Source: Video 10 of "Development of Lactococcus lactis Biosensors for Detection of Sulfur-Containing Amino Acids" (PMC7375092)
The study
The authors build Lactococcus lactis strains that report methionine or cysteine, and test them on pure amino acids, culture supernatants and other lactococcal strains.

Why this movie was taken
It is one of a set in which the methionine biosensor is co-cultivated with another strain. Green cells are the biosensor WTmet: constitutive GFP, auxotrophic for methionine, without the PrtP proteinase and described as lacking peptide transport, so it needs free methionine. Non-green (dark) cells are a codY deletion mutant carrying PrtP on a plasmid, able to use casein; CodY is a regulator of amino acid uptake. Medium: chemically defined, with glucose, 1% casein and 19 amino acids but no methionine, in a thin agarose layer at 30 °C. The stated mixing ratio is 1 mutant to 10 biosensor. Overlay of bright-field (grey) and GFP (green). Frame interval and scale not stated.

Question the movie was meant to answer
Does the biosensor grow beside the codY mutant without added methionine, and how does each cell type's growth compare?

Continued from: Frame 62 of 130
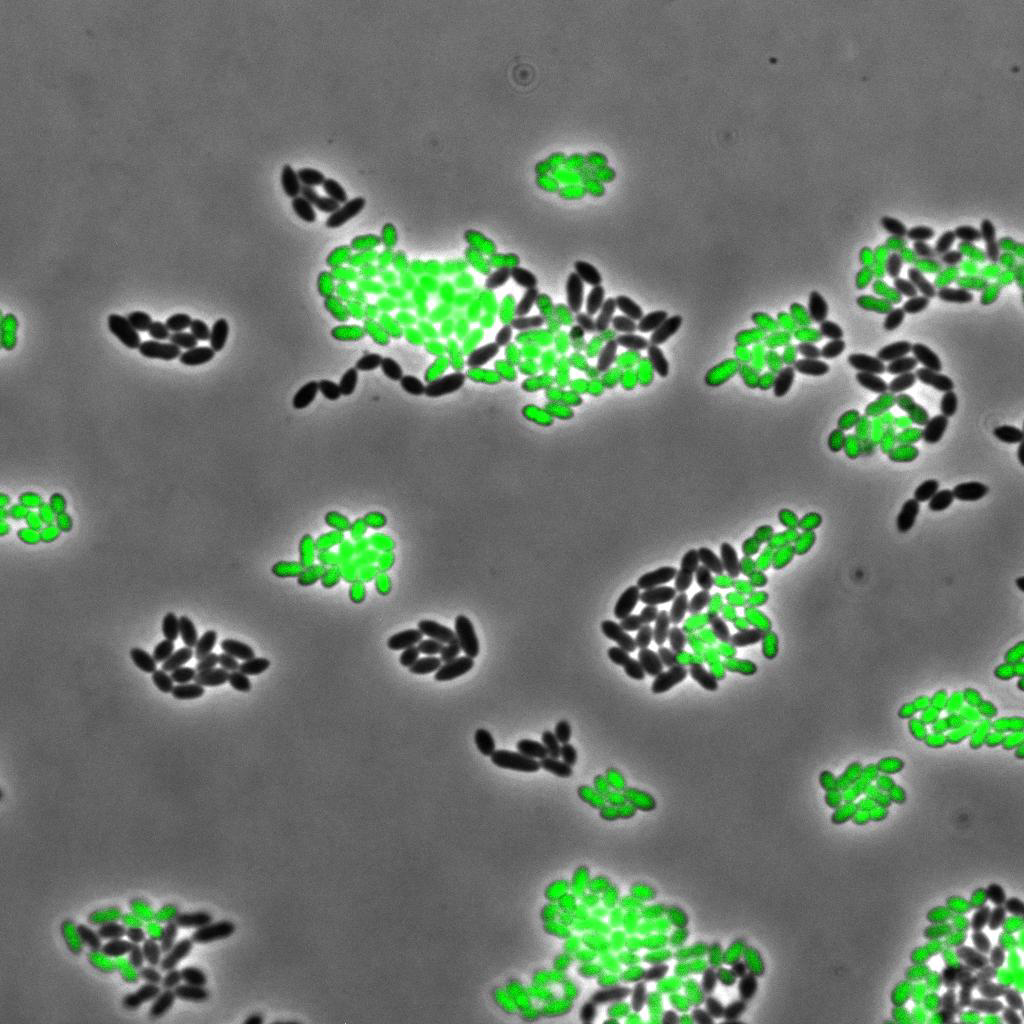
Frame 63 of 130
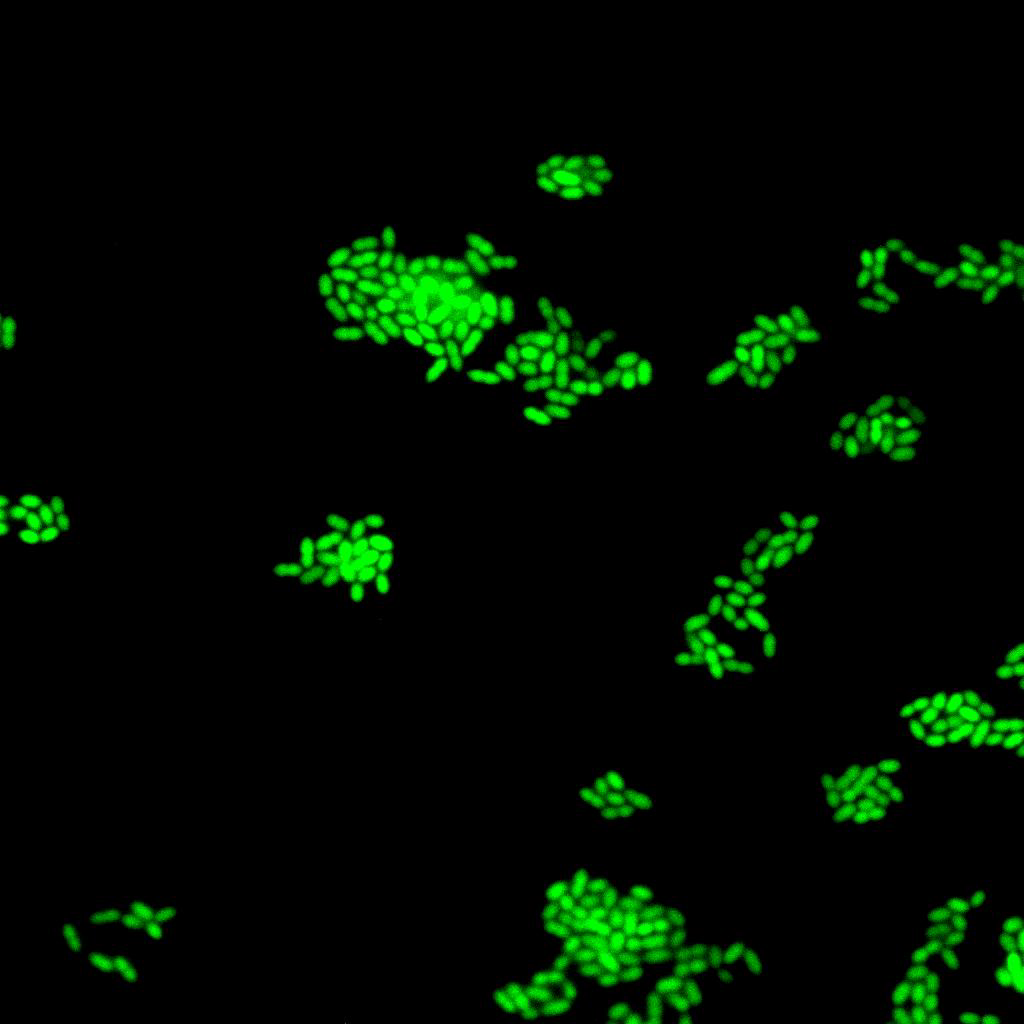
The biosensor stays arrested: its cells keep the same positions, outlines and contacts in pure colonies and beside mutants. The codY mutants have not died or left. They carry no GFP, and this frame lacks its bright-field layer, so their growth cannot be judged. Their places remain as gaps among the biosensor cells of mixed colonies.

With GFP alone, individual biosensors differ clearly in brightness, even within one microcolony, as expected if constitutive expression or growth history varies between cells. Several biosensors among the mutants look dimmer than those packed in pure colonies. Less glow from neighbours could explain this, as could dilution by slight growth, but the cells show no enlargement to support the latter. The middle of the largest pure colony is brightest and hazy, probably because cells overlap or tilt out of the plane there, so the earlier description of flat microcolonies may not hold for it. The GFP seen here within biosensor cells agrees with what they carried in the preceding overlay, so the rise in GFP as growth stopped was in the cells themselves and not merely a bright-field halo around crowded colonies.

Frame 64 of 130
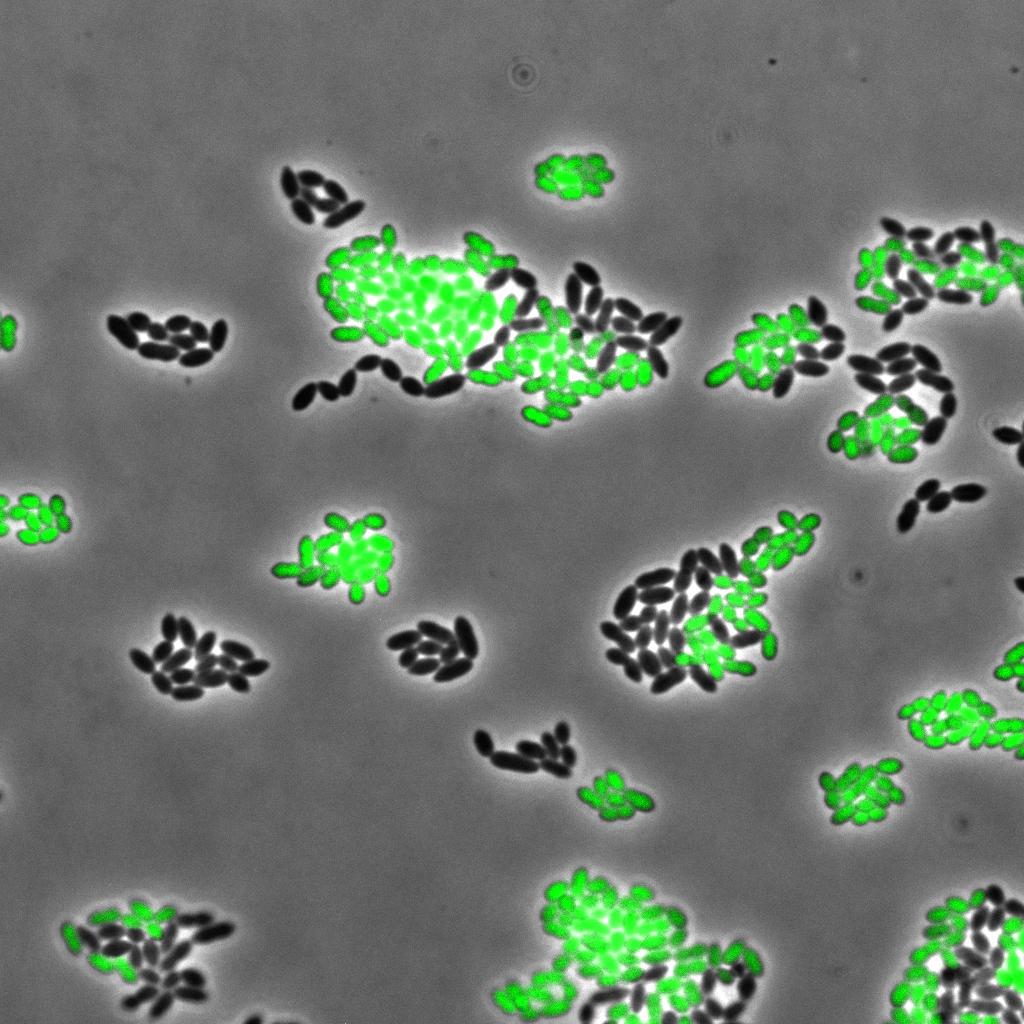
The biosensor remains arrested, keeping the same cells, contacts and outlines both in pure colonies and beside mutants. With bright-field back, the codY mutants turn out to be intact and to fill the gaps seen in the GFP-only frame. The isolated chain still has four cells, so there is no sign of a burst of division since it was last visible, though slight elongation cannot be excluded.

Mutants wedge between and wrap around biosensors in several mixed colonies, yet those biosensors show no recovery. Distance alone is therefore unlikely to explain the stall; more likely the mutants release too little free methionine, or reabsorb it first.

One of the faint GFP spots in the largest mixed cluster coincides with a dark, round profile, probably a cell tipped on end or overlapping another out of the focal plane. Some dimness near mutants may therefore reflect stacking rather than GFP diluted by growth.

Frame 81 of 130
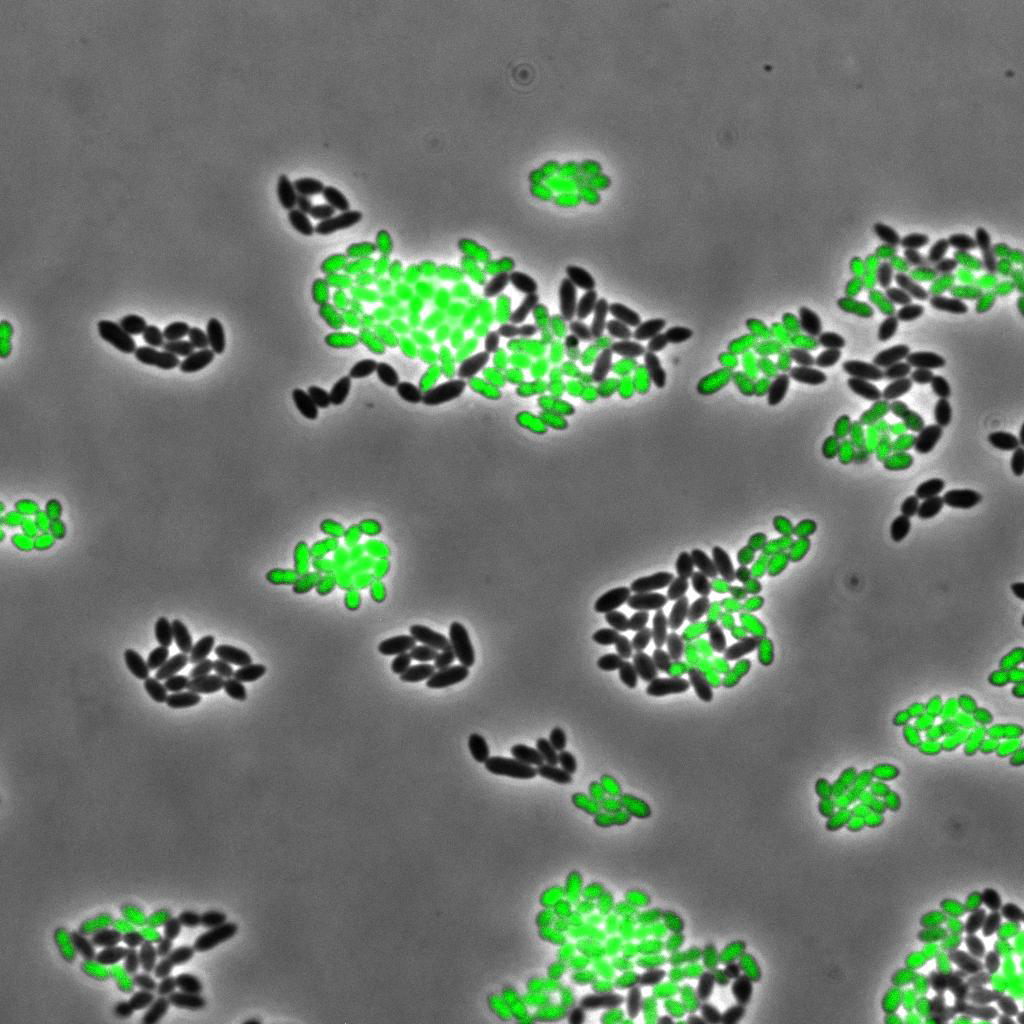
The codY mutants are still growing and dividing, slowly and out of step, so their slowdown is not arrest. In the isolated four-cell chain, one end cell resolves into two daughters, making five, while its neighbours change less. At the edge of the largest mixed colony, an outer mutant also separates into two cells, and late in the interval the outermost swings away. In the arc of mutants beside another mixed colony a bent cell pinches into two. Isolated mutant groups gain only about 3-12% in area.

Much of the visible change is turning at the junctions. The end cell of the long free chain folds back early on, and a long mutant on the rim of another mixed colony rotates outward. Probably the joining wall is cut unevenly, leaving a hinge that gives way under slow growth and crowding.

The biosensor adds no visible cells, near or far from mutants. The mutants' continued division shows that the agarose still supports growth, which modestly strengthens methionine shortage over general exhaustion, though their slow pace could still reflect a worsening environment.

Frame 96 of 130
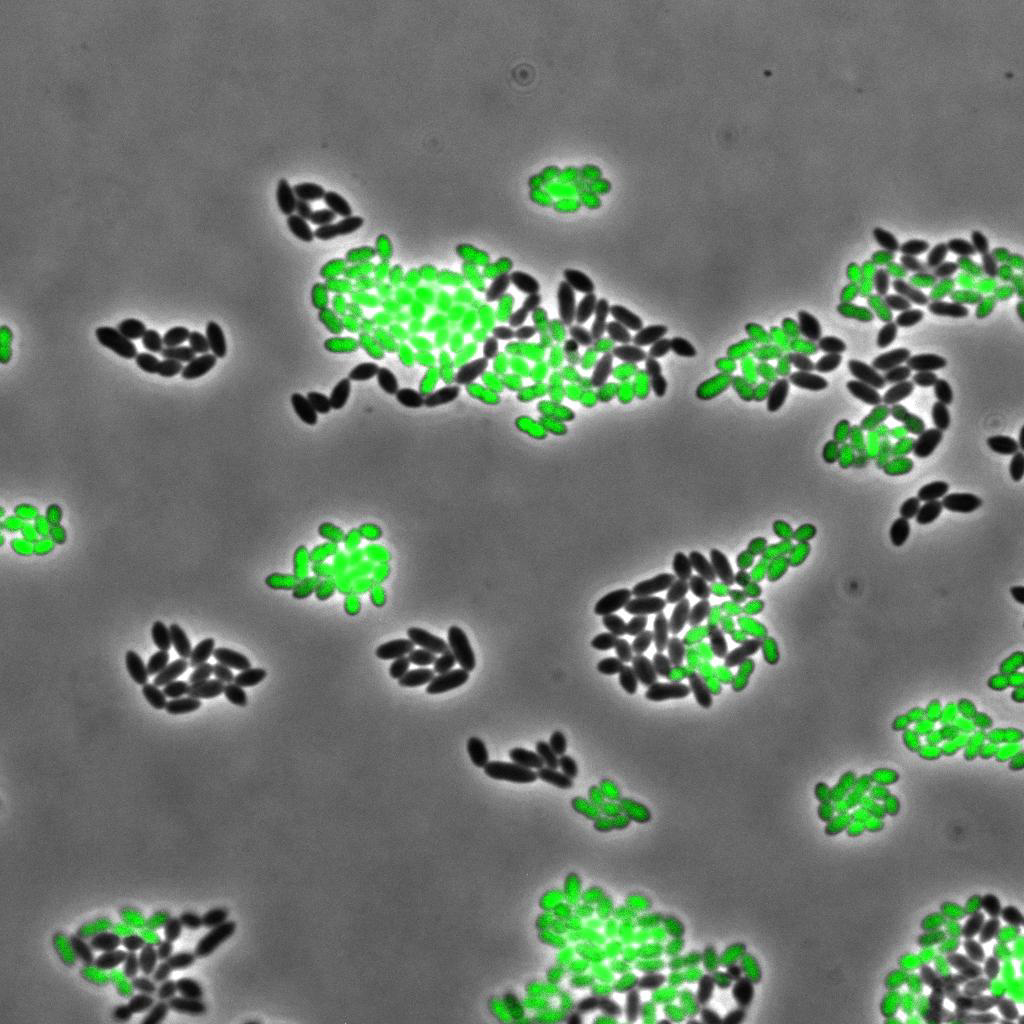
The codY mutants grow more slowly again but have not stopped. The five-cell chain stays at five, and isolated mutant groups gain only about 2-6% in area, while biosensor colonies in the same field stay flat. Some mutants are working through divisions: a curved cell at the rim of the largest mixed colony develops a waist, and a long cell in a compact mutant group beside it begins to constrict. Declining usable peptides or acid from glucose fermentation could explain the slow pace, but the unknown frame spacing prevents a rate.

Small movements continue at cell junctions. The outermost mutant of the largest mixed colony pivots early in the interval, probably pushed or released from strain by slow growth behind it.

The biosensor shows no recovery, near or far from mutants. Its groups become slightly dimmer; without growth, dilution cannot explain this, so bleaching, focus or lower internal pH is likelier. The gap between the strains has become small, so its present stall is weaker evidence for methionine shortage than its much earlier one.

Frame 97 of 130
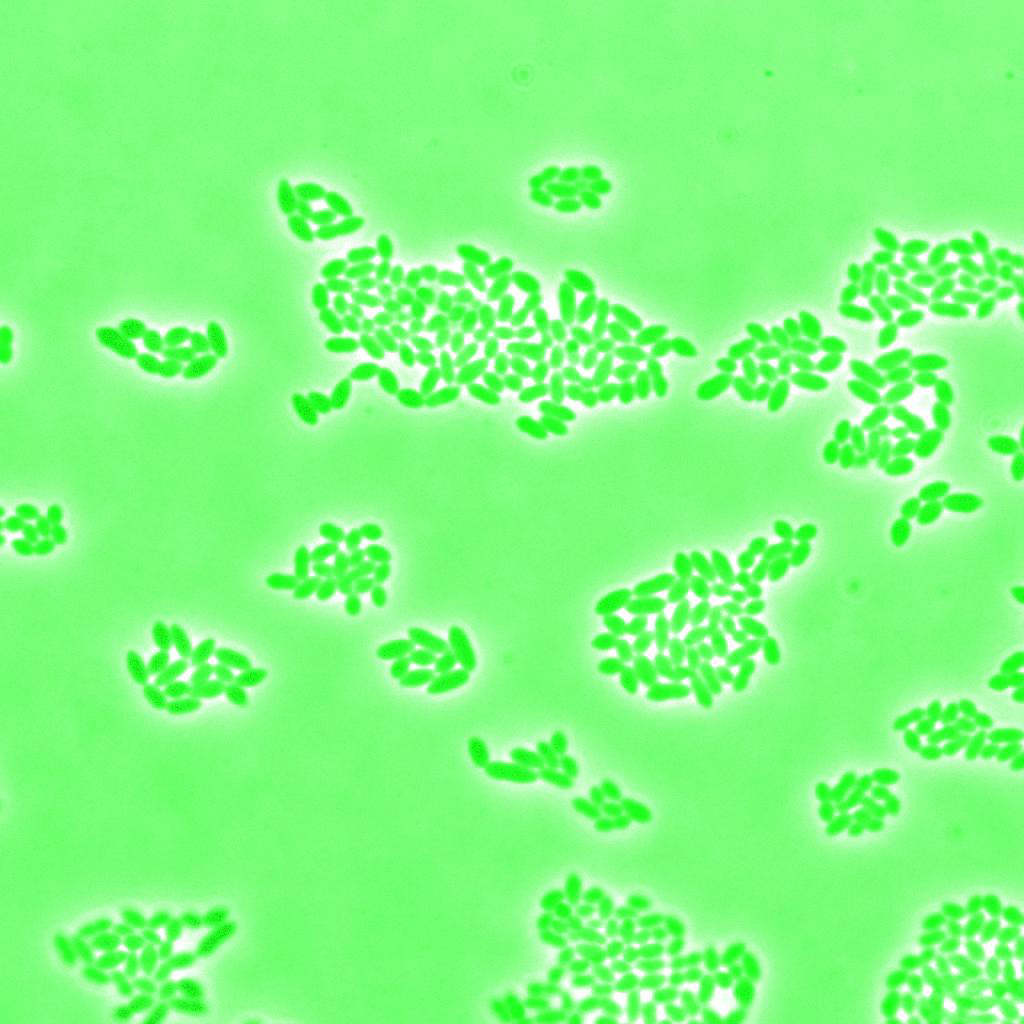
Neither strain visibly grows, divides or moves over this single interval. The five-cell codY mutant chain, the compact mutant groups and the biosensor colonies keep the same cells and contacts, as expected when mutant growth is too slow to show in one frame. The mutants have not begun making GFP: the GFP layer is saturated across cells and cell-free agarose alike, so it cannot report expression or strain identity here, and I identify the strains by their earlier positions.

Without strong local GFP masking their outlines, biosensors inside the largest pure colony resolve as separate ovococci. Around its rim they lie flat in a single layer, but its middle holds round, dark profiles that abut or overlap, probably cells tipped on end or pressed out of the plane. That is where GFP looked brightest and hazy at frame 63, while equally crowded cells nearer the rim carried little haze, so stacking remains a better explanation than neighbour glow alone. Most biosensors look shorter than the longest mutants. Those mutants have become longer since their early divisions, whereas biosensors have kept about the same size, so the difference comes mainly from mutants elongating more per division.

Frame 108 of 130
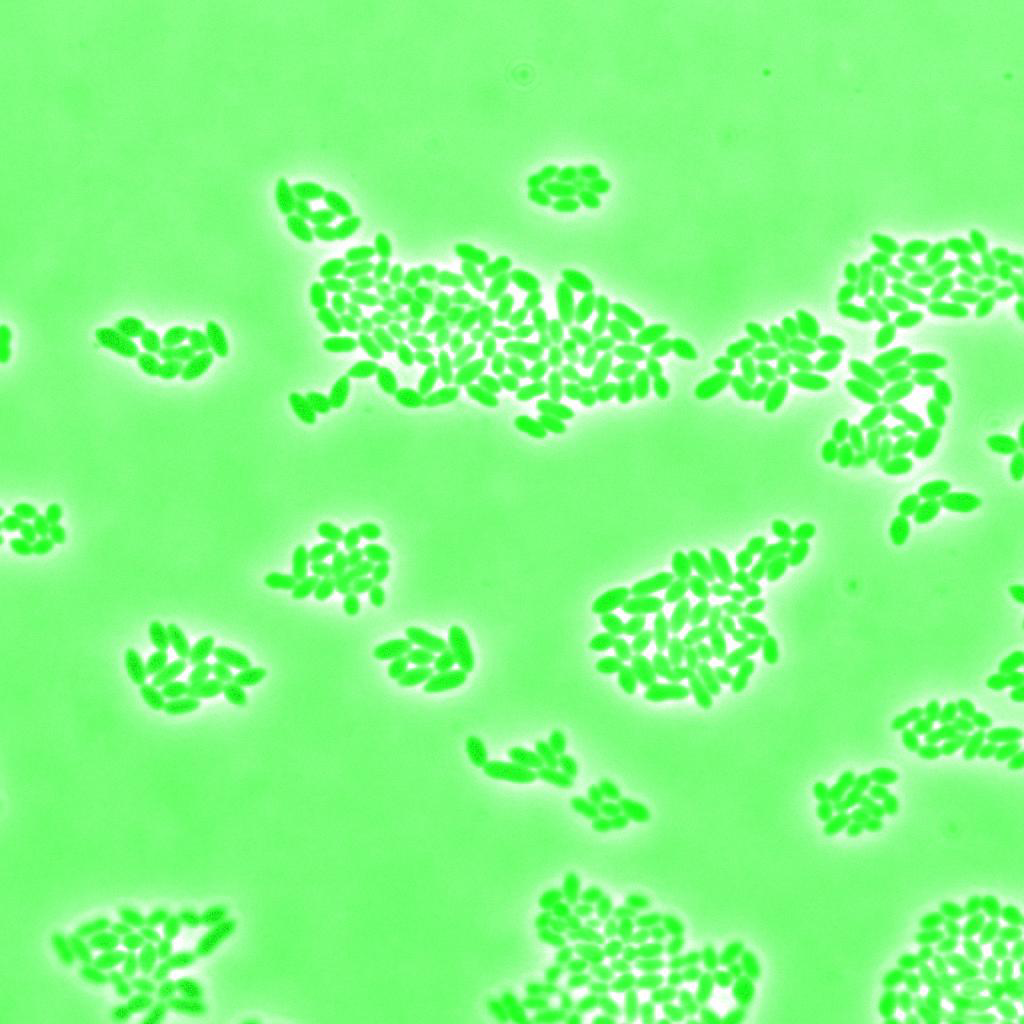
The biosensor is at a visible standstill, while the codY mutants grow only marginally and finish a few divisions. Over eleven frames the five-cell mutant chain stays at five and the long mutant chain keeps its bends and joints. In a compact mutant group beside the largest colony, however, a long cell pinches at its middle and bends into two lobes. In another isolated group a lobed cell separates into two, and at the rim of the largest mixed colony a mutant's waist deepens. These cells were constricting already, so septum completion may be outlasting elongation, whose gain is now only a percent or two.

With 1% casein supplied, bulk casein exhaustion seems a less likely cause of the slow mutant growth than lactic acid from glucose fermentation, or PrtP releasing usable peptides too slowly; neither is measured here. The biosensor shows no late rescue, so any methionine released by the mutants remains too little to restart visible growth, or the same stress now blocks its use. Cells of both strains keep intact outlines, with no visible lysis. GFP remains saturated and uninformative.

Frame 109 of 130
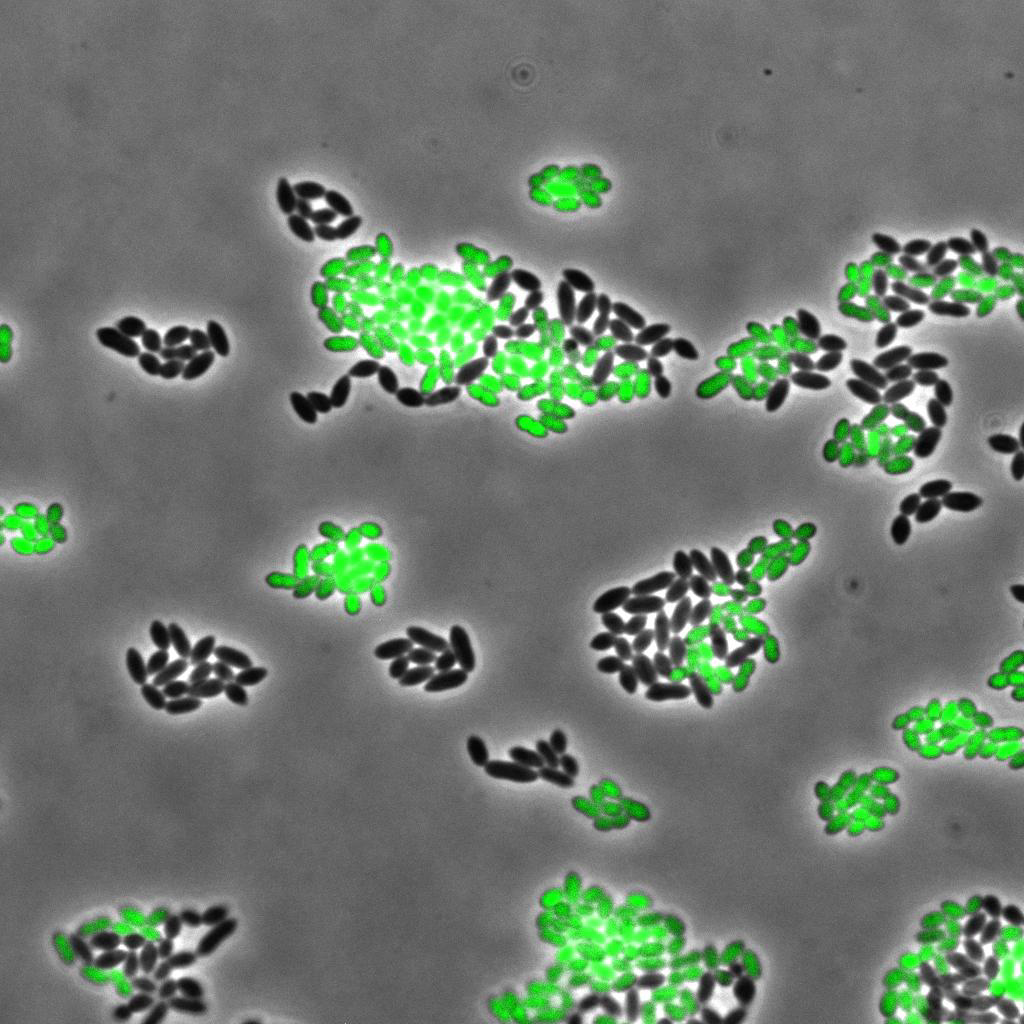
Neither strain visibly grows, divides or moves over this single interval. With usable GFP contrast back, strain identity can be checked directly: the five-cell chain, the long bent chain and the compact groups taken for codY mutants still lack GFP, and the biosensor colonies still carry it. The mutants' late divisions were therefore assigned to the right strain, including those followed while GFP was saturated.

Biosensors retain GFP throughout, which argues against widespread lysis but does not show that they are still synthesising protein or could resume growth. Their brightness does not simply follow contact with mutants: a compact pure colony is dim too, while packed colony centres are bright. Local crowding and colony history probably matter more than any methionine gift from neighbours.

Many biosensors are shorter than the mutants beside them. Mutant cells are on average about a quarter larger in area than at frame 16, while biosensor cells have hardly changed, so slow-growing mutants that elongate further before dividing account for much of this, on top of a difference that was already present early.

